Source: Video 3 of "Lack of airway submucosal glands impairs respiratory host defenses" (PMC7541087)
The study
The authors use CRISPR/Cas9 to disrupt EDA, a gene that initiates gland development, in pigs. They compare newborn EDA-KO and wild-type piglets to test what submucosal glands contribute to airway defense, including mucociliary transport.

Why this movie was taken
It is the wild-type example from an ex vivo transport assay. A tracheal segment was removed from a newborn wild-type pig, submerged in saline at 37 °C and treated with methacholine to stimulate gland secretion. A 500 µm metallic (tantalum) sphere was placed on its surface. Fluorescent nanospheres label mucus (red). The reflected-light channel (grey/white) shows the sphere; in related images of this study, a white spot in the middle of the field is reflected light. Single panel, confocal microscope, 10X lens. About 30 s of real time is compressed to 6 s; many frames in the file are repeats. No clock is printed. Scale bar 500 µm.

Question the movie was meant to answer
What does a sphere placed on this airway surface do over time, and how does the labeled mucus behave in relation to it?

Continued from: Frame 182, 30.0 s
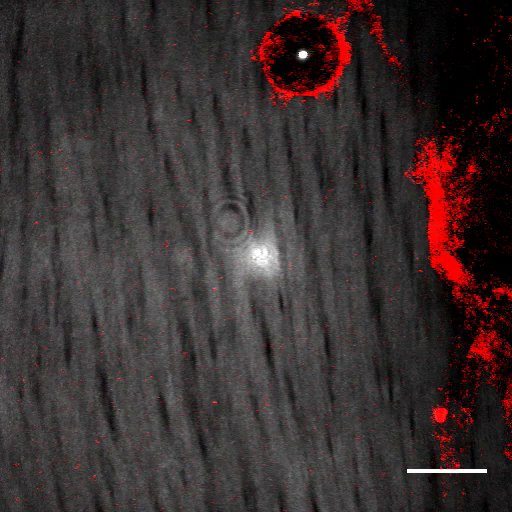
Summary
Airway cilia can move large loads if mucus passes their force on. Here methacholine stimulated secretion, and labelled mucus formed a collar, clump and tail on the sphere from the start. Up to about 17.7 s the sphere barely moved, but its mucus coat turned clockwise by 35–40° and its face rolled by a similar amount, away from the later direction of travel. Cilia pushing on the underside of a load that cannot slide would probably turn it this way. At about 17–18 s the turning reversed. By 20.7 s the clump had swung roughly a quarter turn around the rim, coming to lie ahead of the sphere, which then began to move in growing steps. From 22.7 to 25.7 s, sphere and coat travelled together, with the clump leading on a thin thread, at up to 220 µm per labelled second. Steps then shrank to about 70 µm by 29.7 s. The total path was almost three sphere diameters over stationary epithelium. The face showed no forward roll, so the load was dragged while it slowly turned. This fits cilia pulling on a cohesive gel. Ciliary beating and tension were not visible, and another large mucus band stayed in place throughout.

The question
The sphere first stays in place, then is carried across the airway, slowing towards the end; the frames at 0.0, 15.7, 21.7, 25.7 and 30.0 s show this clearly. Labelled mucus stays attached throughout. It rearranges before the sphere travels (17.7–20.7 s), leads it during the run and remains linked by a thread (24.7–28.7 s). The movie therefore answers the descriptive question clearly. It answers only partly whether mucus pulls the sphere: ciliary force beneath the collar, fluid flow or a slope of the tracheal wall could contribute. The companion EDA-KO movie makes a pull by mucus more likely, because there a sphere with little attached mucus spins but stays within about a tenth of its diameter over its stated 900 s. In other pig work, large particles also wait until strands gather on them (PMC13345036). One run per genotype cannot settle what glands add. There is one new image per labelled second, and the 30 s of labels match the stated duration, so the peak speed is about 13 mm per minute if the labels are real time.

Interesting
1. Turning reverses before transport. A coat wound one way for 17 s, then swung the other way with the clump to the front, could turn an off-centre pull into an effective one. The reversal and the order of events are clear, the cause only a guess; coat slip over still metal is not excluded. Test: cut or soften the strand with a reducing agent before or during motion, and repeat with marked spheres to separate rolling from coat slip.

2. The sphere's course runs roughly 40° from the epithelial streaks, more at the start and less near the end, and the clump takes a similar course. Cilia may drive mucus obliquely, or the streaks may not mark the tracheal axis; in other pig work, transport runs both toward the head and toward the ventral side (PMC5596833). The angle is fairly certain, its meaning is not. Test: map ciliary beat direction with high-speed imaging and track small particles.

3. One mucus band stays put while other mucus travels. It may be anchored, at a gland duct or by goblet-cell mucin as proposed for pig mucus bundles (PMC5596833), or lie beyond ciliary reach. Its immobility is certain, the anchoring moderately likely. Test: image in depth, stain gland and goblet mucins (MUC5B, MUC5AC), and compare EDA-KO tracheas.

